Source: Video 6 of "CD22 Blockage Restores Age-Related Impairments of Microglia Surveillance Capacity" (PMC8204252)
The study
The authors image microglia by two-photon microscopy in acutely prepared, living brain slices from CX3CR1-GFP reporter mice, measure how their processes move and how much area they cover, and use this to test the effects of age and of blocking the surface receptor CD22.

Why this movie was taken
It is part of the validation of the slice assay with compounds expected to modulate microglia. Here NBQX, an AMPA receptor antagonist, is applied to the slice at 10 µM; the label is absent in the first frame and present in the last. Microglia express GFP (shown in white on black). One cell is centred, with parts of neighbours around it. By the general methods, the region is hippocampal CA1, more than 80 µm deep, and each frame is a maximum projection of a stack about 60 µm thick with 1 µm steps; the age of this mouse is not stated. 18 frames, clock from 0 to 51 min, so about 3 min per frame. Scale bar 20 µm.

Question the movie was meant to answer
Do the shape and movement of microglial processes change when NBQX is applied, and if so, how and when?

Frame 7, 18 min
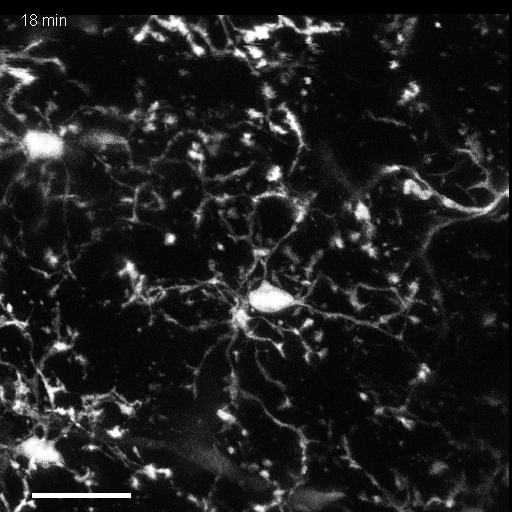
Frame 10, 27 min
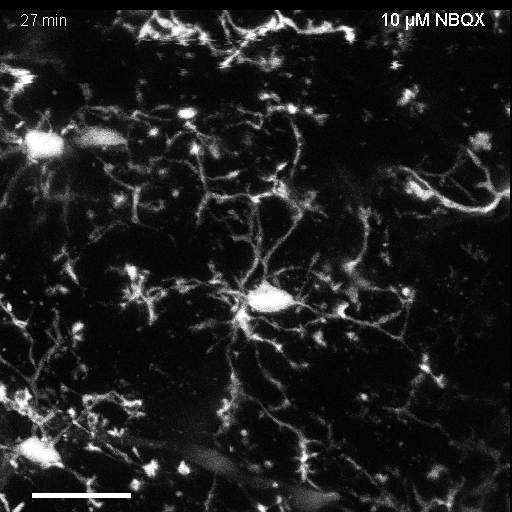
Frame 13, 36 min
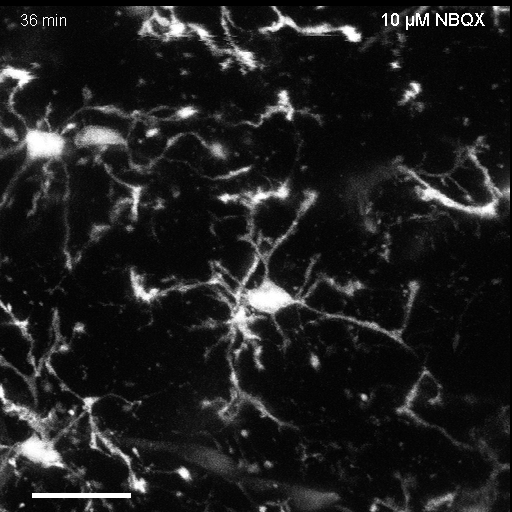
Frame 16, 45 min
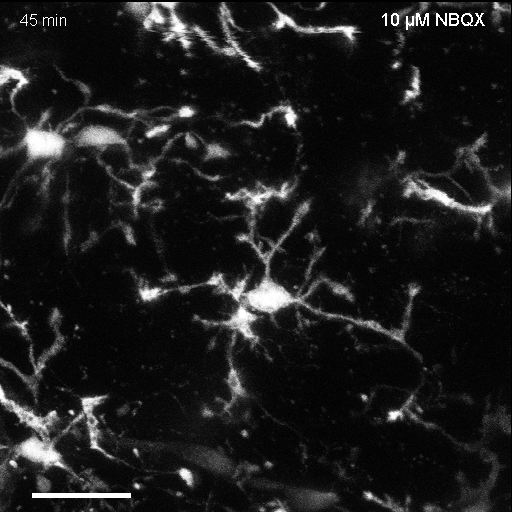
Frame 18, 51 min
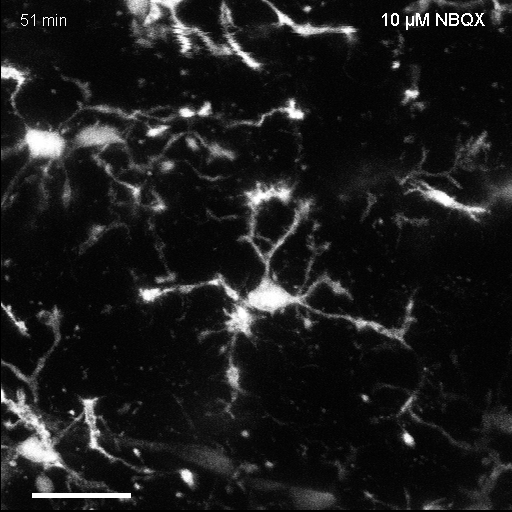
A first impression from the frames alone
A link between two arbors loses its cytoplasm in about 3 min but leaves a thin, beaded thread for about 20 min. Seen: at 21 to 27 min a bright, continuous process runs from the upper endings down to the crossing above the central cell. By 30 min only faint dots remain along the same curved path. That dotted line can still be traced at 36, 45 and 51 min, between a bright bulb at its upper end and the T-shaped ending below. The notes mention the earlier unfolding and retraction but not this remnant. Inference: the process did not simply withdraw. It may have drained toward its ends and left a thin membrane tether, a retraction fibre or a nanotube-like bridge. Thin intercellular bridges between microglia have been reported in other work. A tether could guide regrowth or keep two cells in contact after their arbors separate. Ownership of each end is unproven, and the dimming could also come from the process partly leaving the imaged depth.

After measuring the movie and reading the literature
Some retracting microglial branches leave a faint thread
One bright microglial branch lost about four fifths of its signal within three minutes but left a faint beaded line on its path for about 20 minutes; three other branches in two movies left similar faint lines, while most branches that vanished left none, so this looks like an occasional way of retracting, not a proven bridge between cells.

What cannot be tested comes first. The movie is a maximum projection of cytoplasmic GFP, so whether the remnant is continuous membrane, a hollow tube, or owned by either cell is open.

The observation stands for this one link. Between 21 and 27 min it is a bright process about 12 µm long; at 30 min about 18% of its signal above background is left, and this level holds to 42 min. A faint line can be followed on the same curve to 51 min. Continuity is the evidence: random placements of the curve in dark areas match on contrast alone in 3.9% of cases, but on contrast and continuity together in 0.23%. The upper path was near background before the process arrived. A corrected drift test finds no shift, and a punctum beside the link keeps its place and brightness.

Some measurements go the other way. The lowest sixth is weak, so a full connection is not shown. Beads keep their places only between 36 and 45 min; those at 30 and 33 min do not match each other, and profiles of later frames correlate by up to 0.56 with early ones. Width did not measurably fall. Drainage into the ends is inference: the lower ending had begun to brighten before the link emptied. Bright signal re-entered from the upper end up to 3.8 µm at 48 min and withdrew, although the tip had first grown from below, so ownership is unresolved.

The thread is not unique to this link. A lower branch in the same movie left a smooth fading line, and so did a branch after ATP washout and one during ATP (picture only). Of 46 sharply lost segments in four movies, 18 passed an automatic ridge test, against 1.7-4.1% of random placements. When I viewed all 18, unblinded, only 5 segments from 4 branches were clear threads; most lost branches left none. Video 7 (0 of 8) and Video 4 (0 of 3) gave none. So this is an occasional event, requiring neither NBQX nor, as far as can be seen, a second cell. Its frequency in untreated tissue is unknown.

The paper reports only de-ramification and area measures, and its thresholding probably discards so dim a line. Microglial links that later retract are known in vivo, and beaded retraction fibres in a cultured microglial line. What is left as new is the persistence of such lines in slice tissue, in four branches. A retraction fibre is the likeliest reading, at about 70%; shed fragments are the main rival.

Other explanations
1. Row of shed fragments or vesicles, not a continuous thread (about 12%). For: beads, weak lower end. Against: signal between beads is above flanks; the second branch is a smooth line.
2. Process partly left the imaged depth (about 8%). For: only a projection exists; some other lost segments do look like defocus. Against: stack about 60 µm deep, the punctum beside it keeps position and brightness, the remnant is sharp.
3. Intercellular nanotube between two microglia (about 5%). For: its ends lie at two arbors; re-entry from the opposite side. Against: ownership unknown, lower end weak, other threads seen do not obviously join two cells.
4. A pre-existing fine process alongside (about 3%). For: a neighbour's fine process crosses the upper path early, and profiles of later frames correlate up to 0.56 with frames 3-4. Against: the upper path was near background at frames 1-2.
5. Chance alignment of background puncta (about 2%). For: contrast alone is matched by 3.9% of placements. Against: 0.23% for contrast and continuity together.

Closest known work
Nearest opened: PMC8527836, in vivo two-photon of Cx3cr1-GFP microglia whose processes connect, pass alpha-synuclein, disconnect and retract. Same: transient links in tissue. Different: no persistent line after retraction in the passages read.
PMC13572864 (opened): migrasomes on retraction fibres of cultured HMC3 microglia. Same: beaded retraction fibre. Different: culture, stressed cells.
PMC10195781 (opened): microglial nanotubes over 10 µm in a cell line; same length scale, no retraction remnant.
PMC5783715 (opened), PMC7982483 (opened), PMC5964317 (opened): microglial process retraction and filopodia; no remnant in passages read.
PMC9023195, PMC9950420 (abstracts only): beads as local swellings of retraction fibres in general.
PMC9525614 (retractosomes from broken-off fibres): seen only in a reference list, could not be opened.
Left as new: faint lines that persist in place for minutes after fast signal loss of a ramified microglial process in brain slice, 4 branches in 2 movies. Ten searches were used; the search is limited to open papers.

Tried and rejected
First drift test was weak because it included the fixed scale bar; replaced (a check failed). First search for lost branches missed the target and crashed; discarded. Width change: none measurable. Claim that branches often retract this way: rejected, since only 5 of 46 lost segments are clear threads by eye. NBQX specificity: not supported, as threads also occur in the ATP movie, but there is no long untreated movie among those opened. Stable bead identity from 30 to 51 min: not supported.

